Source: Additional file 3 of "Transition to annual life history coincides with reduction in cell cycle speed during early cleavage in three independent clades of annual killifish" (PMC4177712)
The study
The authors film early cleavage in embryos of annual killifish, whose eggs survive the dry season in mud by entering diapause, and of non-annual relatives, and compare their cell division. In one annual species they also image cell cycle phase with a fluorescent reporter.

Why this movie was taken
To follow cell cycle phase in a living Nothobranchius furzeri (annual) embryo. Two FUCCI mRNAs were injected at the one-cell stage: geminin-azami green (green, marks S/G2) and cdt1-kusabira orange (shown red, marks G1). Cells in M phase should show no fluorescence; most of the reporter protein accumulates in nuclei. The embryo lies in agar. Images are reconstructed from confocal stacks (250-350 µm deep, one plane every 6 µm), taken every 13 min for almost 24 h at room temperature. Single panel; a clock is printed at lower right (03:48 to 21:26, apparently h:min). Brightness and contrast were adjusted. No scale bar is visible.

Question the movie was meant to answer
Which cell cycle phases do the cells of the early embryo show over time, and how does the timing compare between cells?

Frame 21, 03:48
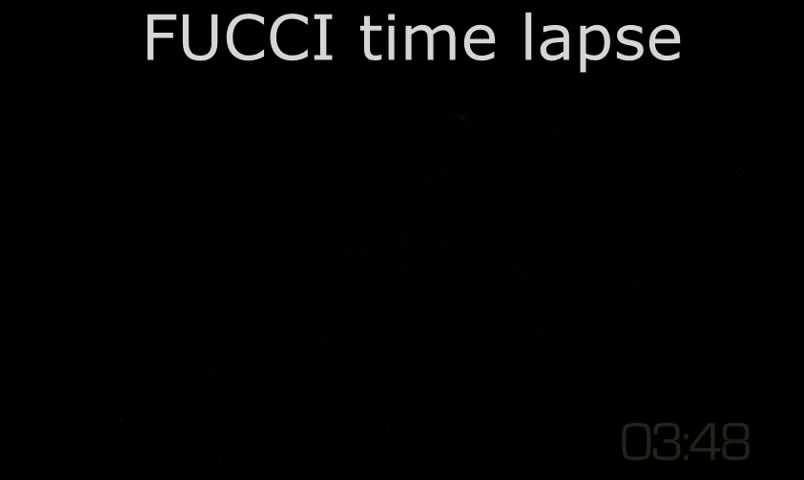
The embryo's cell cycle state cannot be read yet: the scene is still fading in, so the missing nuclei and the faint diffuse haze say nothing about how much reporter the blastomeres hold, and the isolated specks are not cells.

In a killifish egg, cleavage is confined to a cap of cytoplasm on a large yolk. The blastomeres there divide without growing and, in fishes generally, rely first on maternal proteins and mRNAs. Each blastomere inherits a share of the injected FUCCI mRNAs and probably translates them continuously, so protein destruction sets the readout. APC/C ubiquitin ligase removes the geminin reporter from late mitosis through G1, while SCF-Skp2 removes the Cdt1 reporter in S and G2 (PMC6842169). Early zebrafish cleavages alternate S and M phases almost without gaps, and nearly in step. The movie tests whether N. furzeri blastomeres do the same, or whether G1 appears and neighbours drift out of phase.

Darkness therefore cannot mean that all the cells are in M phase. Once the image is at full brightness, too little translation, fluorophore maturation or nuclear import, or imaging depth, could still hide the nuclei. Cell number and phase remain unreadable.

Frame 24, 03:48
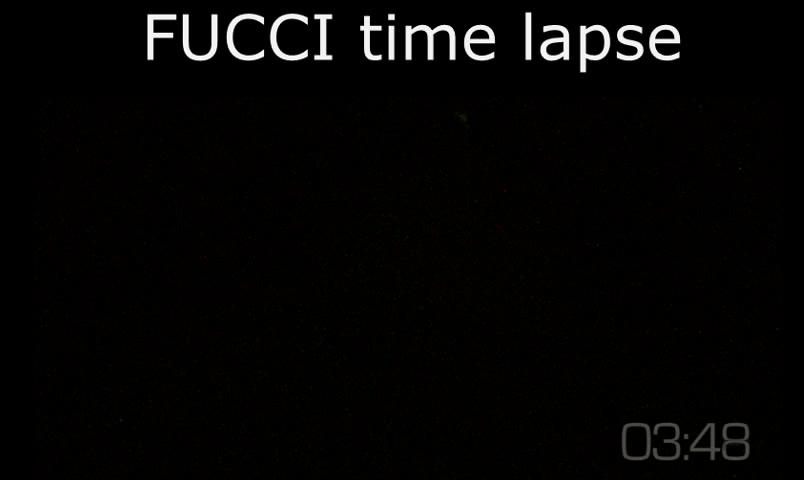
The embryo has not advanced: the clock still reads 03:48, so this is the same moment in its development. The faint signal rises everywhere along with the clock lettering, which points to a fade-in of the movie rather than to the blastomeres making more geminin or Cdt1 reporter.

What emerges is a slightly stronger diffuse haze in the middle of the field, with both reporter channels mixed as fine grain and no nucleus-sized spots. The haze could be weak cytoplasmic reporter or yolk autofluorescence, and the fixed specks are too small and scattered to be read as nuclei. No cell can yet be assigned to G1, S/G2 or M, and synchrony cannot be judged until the image reaches full brightness.

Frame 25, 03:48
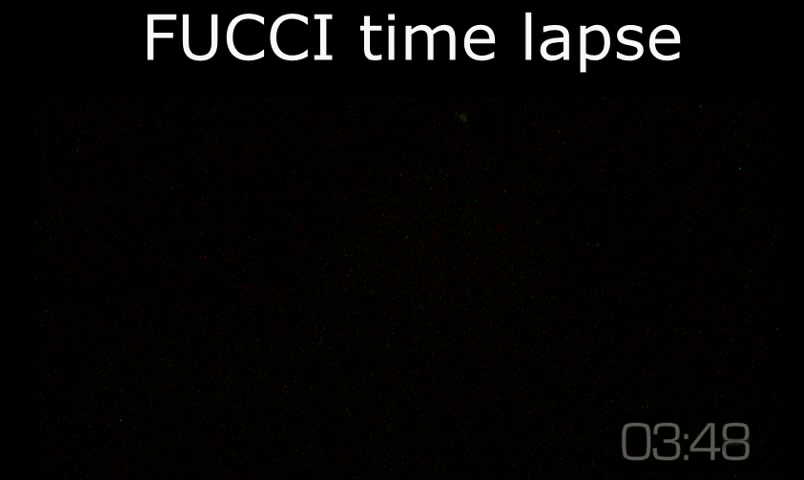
The embryo has not visibly changed: the clock still reads 03:48, and the image is only fading in further. Neither the geminin nor the Cdt1 reporter has resolved into nuclei. The two channels remain a sparse grain of isolated specks, and the one brighter spot near the edge of the field has not moved and carries both signals, which fits debris or autofluorescence better than a nucleus in a single cell cycle phase.

The clock lettering is still grey, so the fade is probably incomplete. The lack of nuclear signal therefore says nothing yet about reporter production, or about whether the blastomeres are in M phase. The useful test will come once the clock advances at full brightness: nuclei rich in geminin reporter would indicate S/G2, Cdt1-rich nuclei would indicate G1, and a mixture of the two among neighbours would suggest cells out of step.

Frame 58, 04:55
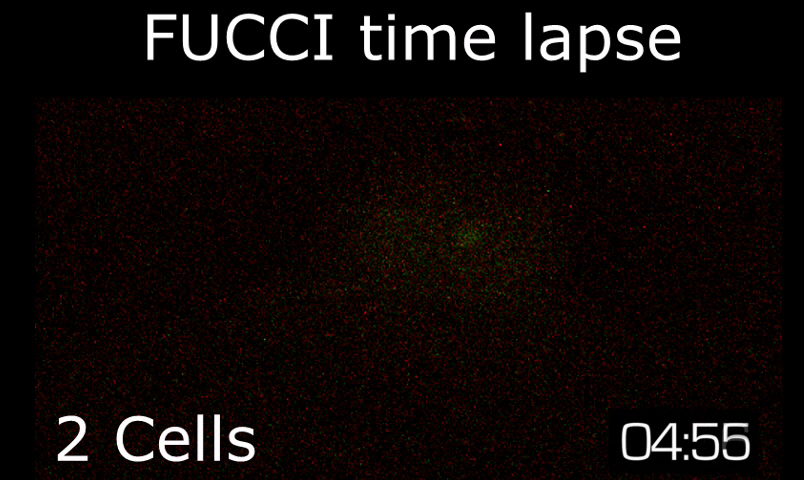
The two-cell embryo is now making readable geminin reporter, and one cell is concentrating it in a nucleus. Blastomere borders are not visible, so the count rests on the printed label. At full brightness at 03:48 the cap of cytoplasm is only just above the noise in both channels. A diffuse geminin haze strengthens over it from 04:17, and a compact denser spot is already distinct from about 04:31 and persists to 04:55.

The haze is probably newly translated reporter in the cytoplasm, and the spot an S/G2 nucleus importing it. The second cell shows no clear spot; it could be in M phase, or its nucleus may be too faint, deep or hidden behind the first, so asynchrony is not yet shown. Cdt1 reporter also builds up slowly: its grain outside the embryo stays level while its haze over the cap more than doubles between 03:48 and 04:55. It forms no nuclear spot, so this is cytoplasmic reporter and not a sign of G1. The label stays at two cells for over an hour, much longer than a zebrafish cleavage cycle of roughly 15 minutes.

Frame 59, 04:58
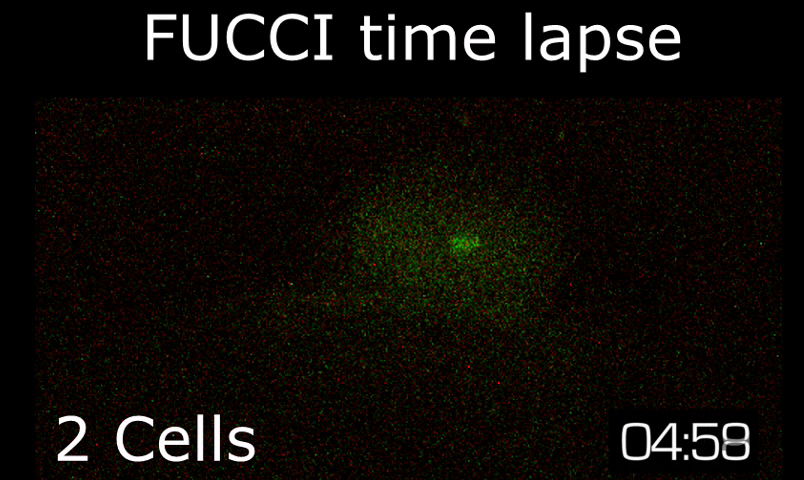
One blastomere keeps geminin reporter in what is very probably its nucleus, which strengthens the S/G2 reading. The spot stays in nearly the same place. It looks denser and sharper than at 04:55, but the geminin background grain doubles in the same step, so most of that is display gain. Allowing for it, the nuclear spot's excess over the cytoplasm is almost unchanged, while the cytoplasmic haze rises by roughly 40%. That still fits continuing translation with little APC/C-driven destruction of geminin at this point. The clock advances only 3 min, less than the 13 min sampling interval, so no import rate can be taken from it.

The spot is slightly elongated, but at this noise level that does not show a dividing nucleus or two nuclei. The other cell of the labelled pair still shows no distinct nucleus; M phase, low signal and depth all remain possible, so asynchrony is unproven. Cdt1 reporter keeps a faint haze over the cap, slightly stronger than before, with at most a trace in the nucleus. G1 is therefore not detected, though weak Cdt1 reporter could be missed.

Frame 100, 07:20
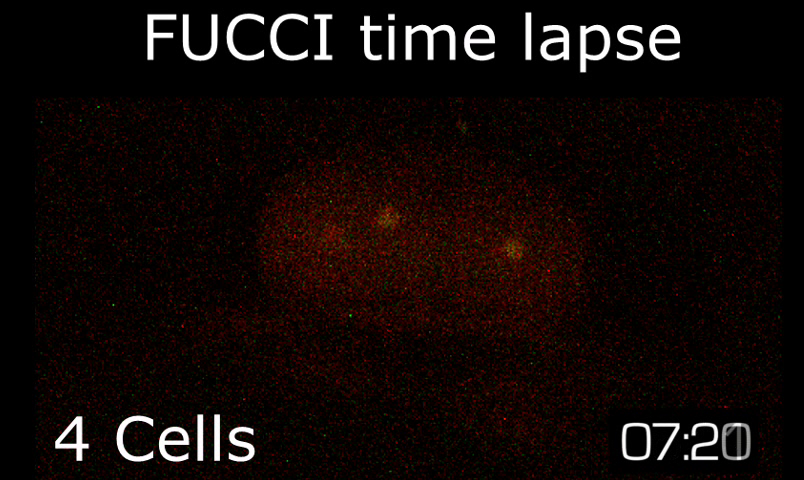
The visible blastomere has gone through mitosis, and the embryo is now labelled four cells. Its geminin-rich nucleus peaks in the stack shown to 05:23. By 05:26 the nuclear spot is gone while geminin reporter still fills the cytoplasm, as expected if the nuclear envelope broke down and released it. That cytoplasmic pool falls from about 05:54 and is near noise by 06:08, too late to explain the loss of the spot and probably due to APC/C-driven destruction at mitotic exit. The labelled cytoplasm widens meanwhile, and by 06:35 a cleft separates it into two cells.

Cdt1 reporter rises steadily over the cap throughout, against a level background, so the protein is slowly accumulating. Two nuclei appear between 06:35 and 06:49, clearer in Cdt1 than in geminin, and both reporters are distinct in them by 07:03. At 07:20 these two carry both, while a third nucleus has clear Cdt1 but no detectable geminin. Cdt1 first could mean a brief G1, but re-formed nuclei importing stored Cdt1 before geminin is remade would look the same. The two clear nuclei brighten together; the third may lag slightly, or carry less geminin mRNA.

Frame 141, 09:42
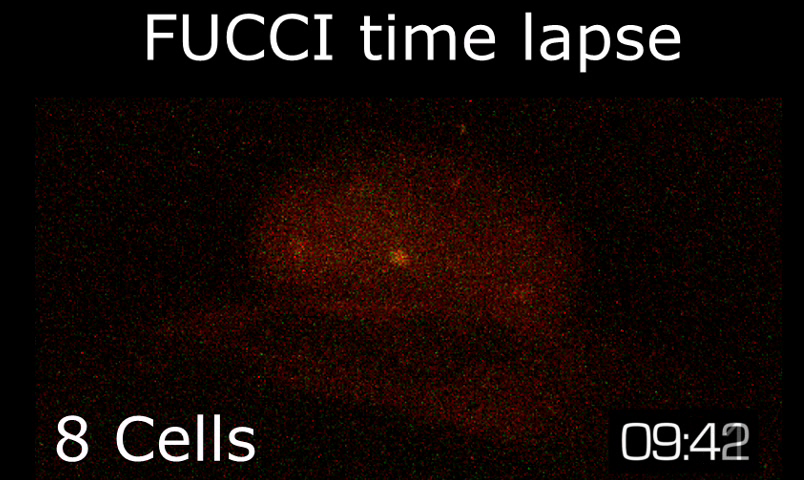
The embryo has completed another nearly synchronous mitosis and is labelled eight cells. Its two clear nuclei about double their geminin reporter between 07:20 and 07:44 while their Cdt1 hardly changes, which fits S/G2 without visible Cdt1 destruction. The third nucleus gains geminin about one sampling interval later, yet all three lose their spots together by 07:58. Geminin then fills the cytoplasm, probably released by nuclear envelope breakdown. That pool falls from 08:26; at 08:40 little is left except a thin geminin line along the yolk-facing base of the cap, gone by 08:54. Cdt1 haze remains, so probably APC/C is again clearing geminin selectively, reaching the cytoplasm next to the yolk last.

Faint Cdt1-bearing nuclei appear from about 09:10 with little or no geminin, and by 09:42 the central one clearly carries both reporters. This order fits a short G1-like state before S phase, but geminin may simply need resynthesis after its destruction, so G1 remains unproven. The losses of nuclear geminin at 05:26 and 07:58 put the cycle near 2.5 h. The nuclei now differ in brightness, which could be a small offset in phase or just depth; most of the eight cells cannot be scored.

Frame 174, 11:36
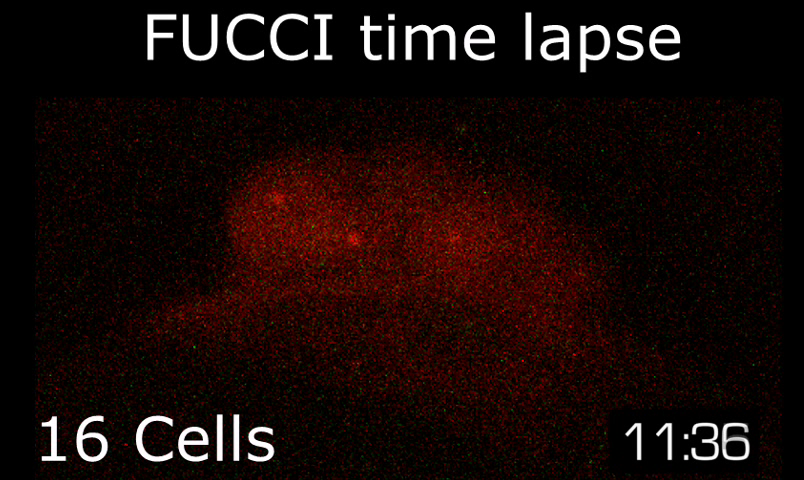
The embryo has completed another mitosis and is labelled 16 cells, but its cells are no longer clearly matched. At 10:02 the central nucleus is already geminin-rich while one near the edge of the cell cap is still mainly Cdt1. That edge nucleus fades by 10:20, while the central one stays bright and another becomes geminin-rich. Depth alone explains such different reporter ratios poorly; either the cells differ slightly in phase or they inherited unequal mRNA doses, as the edge's weaker geminin haze at 10:37 suggests.

By 10:37 all visible nuclei have released their reporter, probably by nuclear envelope breakdown. Geminin is mostly gone by 10:58, but lingers along the base, as it did at 08:40, and on one flank, hinting at staggered mitotic exit. By 11:36 three nuclei hold Cdt1 with little or no detectable geminin, repeating the G1-like state, though delayed geminin resynthesis remains possible. Successive losses of nuclear geminin keep the cycle near 2.5 h, without obvious lengthening.

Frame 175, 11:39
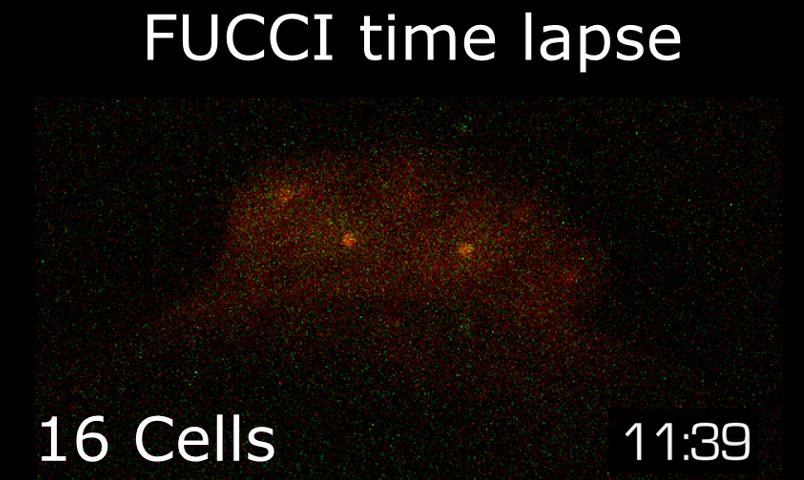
The blastomeres are leaving the Cdt1-only state and probably entering S phase. The two clearest nuclei, which held Cdt1 reporter without detectable geminin at 11:36, now carry both and stand out more sharply from the cytoplasm, as expected if re-formed nuclei are importing reporter. Geminin grain rises even outside the embryo, so part of the gain is noise or display scaling, but its concentration in the nuclei is real signal. This repeats the order seen from 09:18 to 09:42. It still cannot separate a brief G1 from the time needed to resynthesize geminin once APC/C activity falls.

These two nuclei change together, so they are closely matched in phase. The nucleus near the cap's edge is more diffuse but also gains geminin, while a faint possible nucleus on the opposite flank remains mainly Cdt1. That could be a small lag, or low geminin signal. The 3 min clock step is shorter than the sampling interval, so it gives no reliable rate.

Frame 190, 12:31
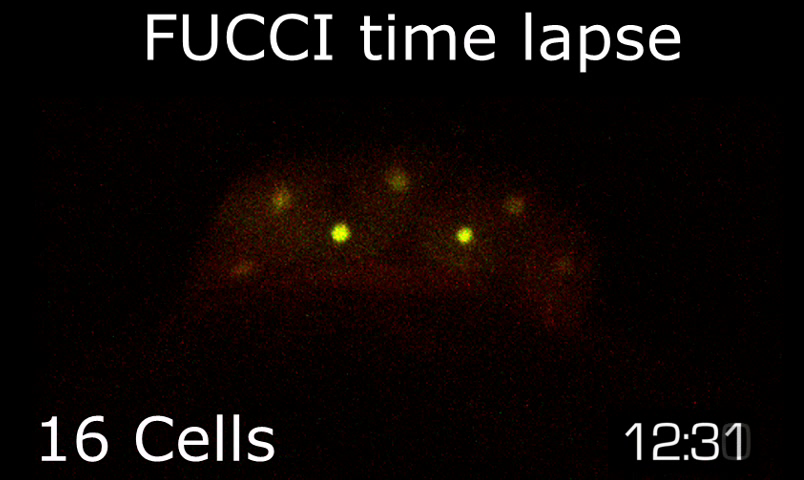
At least seven nuclei now carry reporter, and the two central ones have moved into S/G2. They pass from mainly Cdt1 at 11:39, through both reporters near 11:57, to strongly geminin-rich by 12:31. They also look larger and rounder, as expected for nuclei importing protein, though brightness exaggerates size. The fading haze is at least partly display rescaling around these bright nuclei. Cdt1 is not clearly lost from them, so its destruction in S phase may be incomplete.

The surrounding nuclei gain geminin too, but the lowest flank nucleus still leans toward Cdt1. That could be a phase lag, less mRNA, or greater depth, which can dim the geminin channel more. The upper-flank nucleus almost matches the central pair at 12:07, then becomes dimmer and more diffuse within geminin-containing cytoplasm by 12:20, while its neighbours do not dim as much. Early envelope breakdown is possible, and would fit the edge nucleus that faded first last cycle, but movement in depth is not excluded.

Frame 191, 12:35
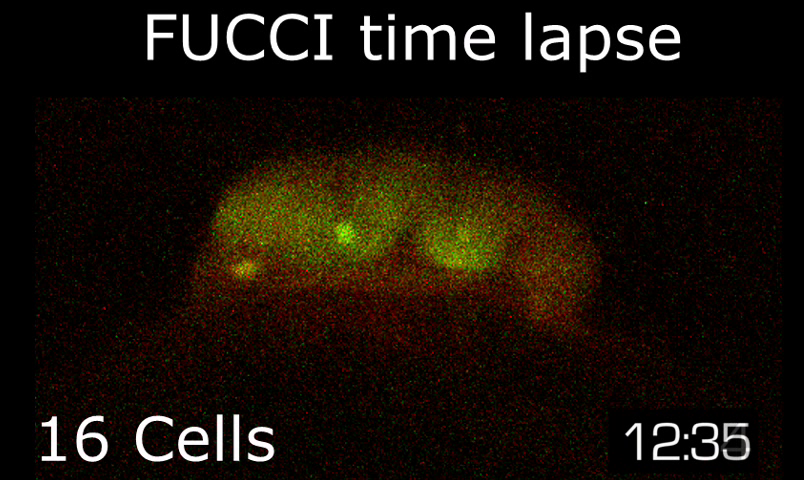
Most of the visible blastomeres have entered mitosis, but not at the same moment. Five of the seven scored nuclei have lost their spots, and geminin reporter now fills rounded, cell-shaped areas of cytoplasm, as expected when nuclear envelopes break down and release it. Display rescaling exaggerates the haze. Geminin therefore survives into early mitosis, so these M-phase cells are not dark; APC/C clearance should come later.

The two central nuclei were closely matched at 12:31, yet one has dispersed while the other keeps a dim, geminin-rich spot, probably a nucleus still releasing its contents. The lowest flank nucleus stays compact with both reporters. Its persistence strengthens the phase-lag reading, although unequal mRNA may still affect its colour balance. The opposite flank's mainly Cdt1 haze probably reflects less geminin there.

The offset looks like minutes, but 13 min sampling cannot measure it precisely. Nuclear loss comes about 2 h after the last round, so the cycle is not lengthening.

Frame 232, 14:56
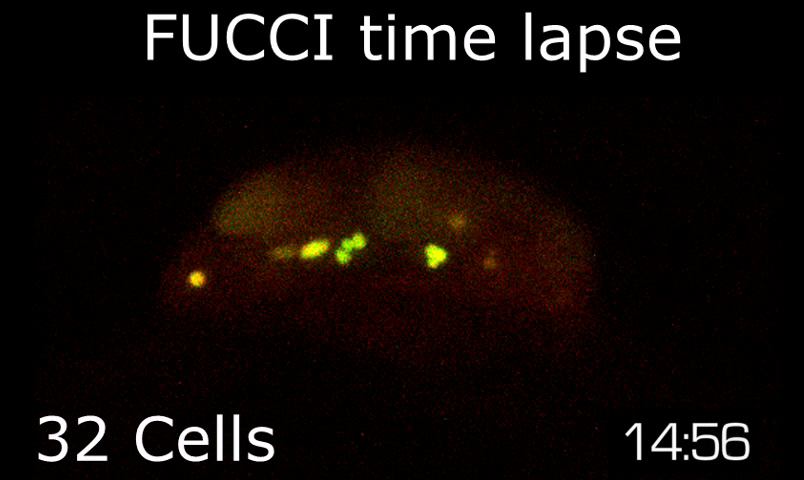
The embryo has completed another mitosis, is labelled 32 cells, and is entering the next with its cells clearly out of phase. The last spots of the previous round, including a small two-reporter spot on the opposite flank, disperse by about 13:02. The upper-flank cell whose nucleus dimmed first at 12:20 is also among the first to lose geminin, by 13:02, so it probably did lead that mitosis. Geminin was largely cleared by 13:23, lingering along the base as in earlier cycles.

Nuclei re-form by 13:43, at first mainly with Cdt1, and regain geminin by 14:32. One of two upper-flank nuclei loses its spot by 14:25, its neighbour by 14:39, and most upper central nuclei by 14:56, with both reporters spread through cell-sized areas, as expected after envelope breakdown. The row nearer the yolk remains nuclear and strongly geminin-rich, so it trails the upper flank by at least half an hour. An outlying nucleus retains relatively more Cdt1. Cdt1 persists alongside geminin, suggesting incomplete S-phase destruction.

Several lagging nuclei look lobed, possibly from unmerged karyomeres, abnormal division or overlapping nuclei. The upper flank's cycle is about 2.1 to 2.3 h: its cells are pulling ahead, not slowing.

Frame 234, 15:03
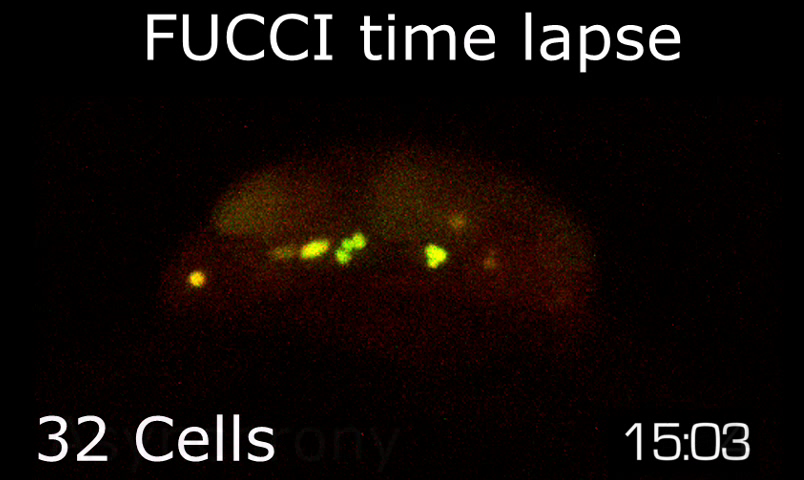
The embryo shows no measurable change between 14:56 and 15:03. The upper blastomeres still have both reporters spread through their cytoplasm, the row nearer the yolk still holds geminin-rich nuclei, and the outlying nucleus still carries relatively more Cdt1. Lobes, spot brightness and even the background grain stay the same, so this is almost certainly one confocal stack held on screen while the clock runs, as expected with 13 min sampling. It therefore gives no evidence that mitosis has paused or that the lagging nuclei are stable. It also means the clock times I gave for earlier events are uncertain by up to about one sampling interval.

A faint caption, apparently "Asynchrony", is emerging behind the cell count. That is the authors' reading rather than new data, but it agrees with dispersed and intact nuclei coexisting in one stack. Whether the yolk-side row follows into mitosis needs the next stack.

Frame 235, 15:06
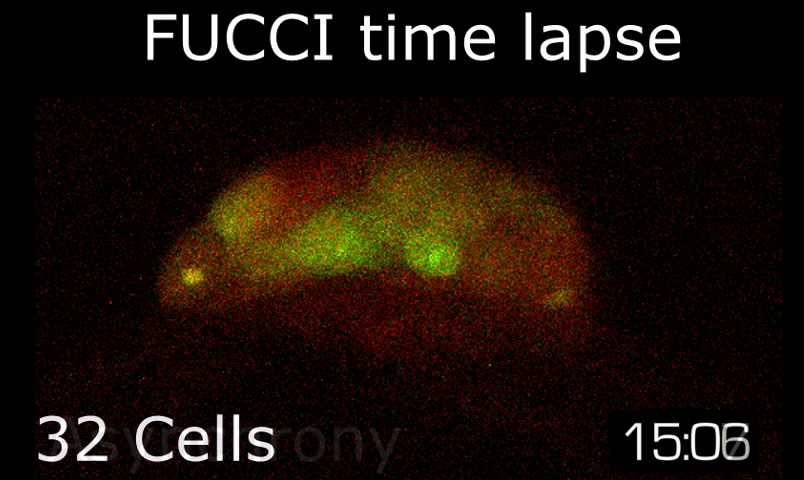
The yolk-side blastomeres have now followed the upper cells into mitosis. Their bright, lobed nuclei are gone, and geminin reporter fills broad cell-sized areas around the same positions, as expected after envelope breakdown. Display rescaling exaggerates this haze. One of these cells keeps a denser, geminin-rich centre, probably a nucleus caught while emptying. The lobes dispersed together within one stack, so odd nuclear shape did not visibly block mitotic entry.

The upper cells still hold cytoplasmic geminin, so APC/C has not yet cleared it there. The yolk-side row lags the upper central cells by roughly one sampling interval, but the leading upper-flank cells, which dispersed from 14:25, by about 40 min. Between the upper cells lies a Cdt1-rich, geminin-poor area; it could be a cell already leaving mitosis, but it was geminin-poor before, so low mRNA or depth is possible.

The outlying flank nucleus stays compact with both reporters, so the spread across the embryo is wider still, and a fainter one shows on the opposite flank. A lowest-flank cell was also late at 12:35, so cells at the lowest margin may lag repeatedly, although lineage cannot be traced.

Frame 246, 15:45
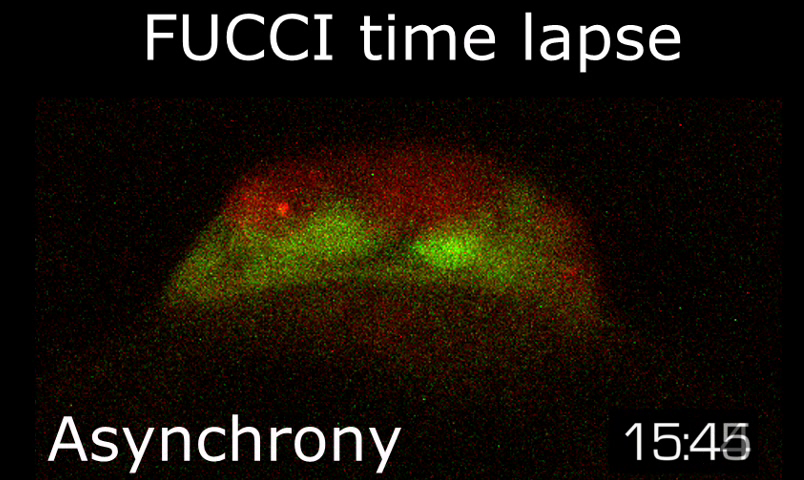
The upper blastomeres are leaving mitosis while the yolk-side row is still in it, so the lag now extends from mitotic entry to exit. Geminin disappears from the outer upper cell first, by 15:21, then from most of the upper central area by 15:37. Cdt1 remains in both, as expected if APC/C selectively destroys geminin at exit. The outer cell then gains a compact Cdt1-only spot, very probably a re-forming nucleus in the G1-like state.

The yolk-side cells still hold geminin throughout their cytoplasm, and the dense centre in one has dispersed, supporting a nucleus caught while emptying. The outlying flank nucleus has also dispersed by 15:21, and geminin fills its cell, so that late cell has followed into mitosis. Exit seems to follow entry order: early cells clear geminin first. That suggests each cell runs its own clock, though unequal mRNA could still alter signal strength. No change is visible from 15:37 to 15:45, probably the same held stack.

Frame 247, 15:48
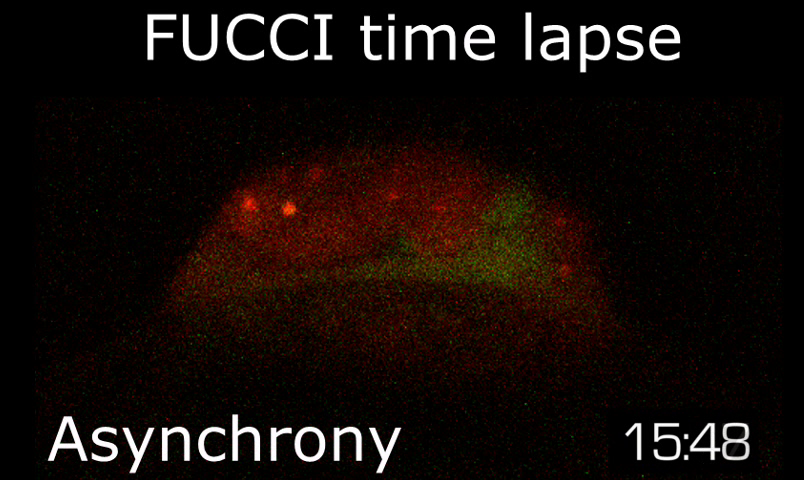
The yolk-side blastomeres have now cleared geminin, following the upper cells out of mitosis. The geminin that filled them at 15:45 is mostly gone within one stack while Cdt1 haze remains. Whole-image dimming would not spare Cdt1, so APC/C-driven destruction is again the likely cause. No nuclei have yet re-formed in that row.

The upper cells are further ahead. The first Cdt1-rich nucleus is brighter and more orange, perhaps a trace of returning geminin, and a second has formed beside it; they could be sisters, but the division was not seen. Fainter Cdt1 spots across the upper cells and on the opposite flank are probably younger or deeper nuclei. The order of exit therefore still matches the order of entry.

Geminin lingers in part of that opposite flank and along the base, as in earlier cycles. Late cells could explain the flank; the base may be cytoplasm next to the yolk where destruction arrives late.

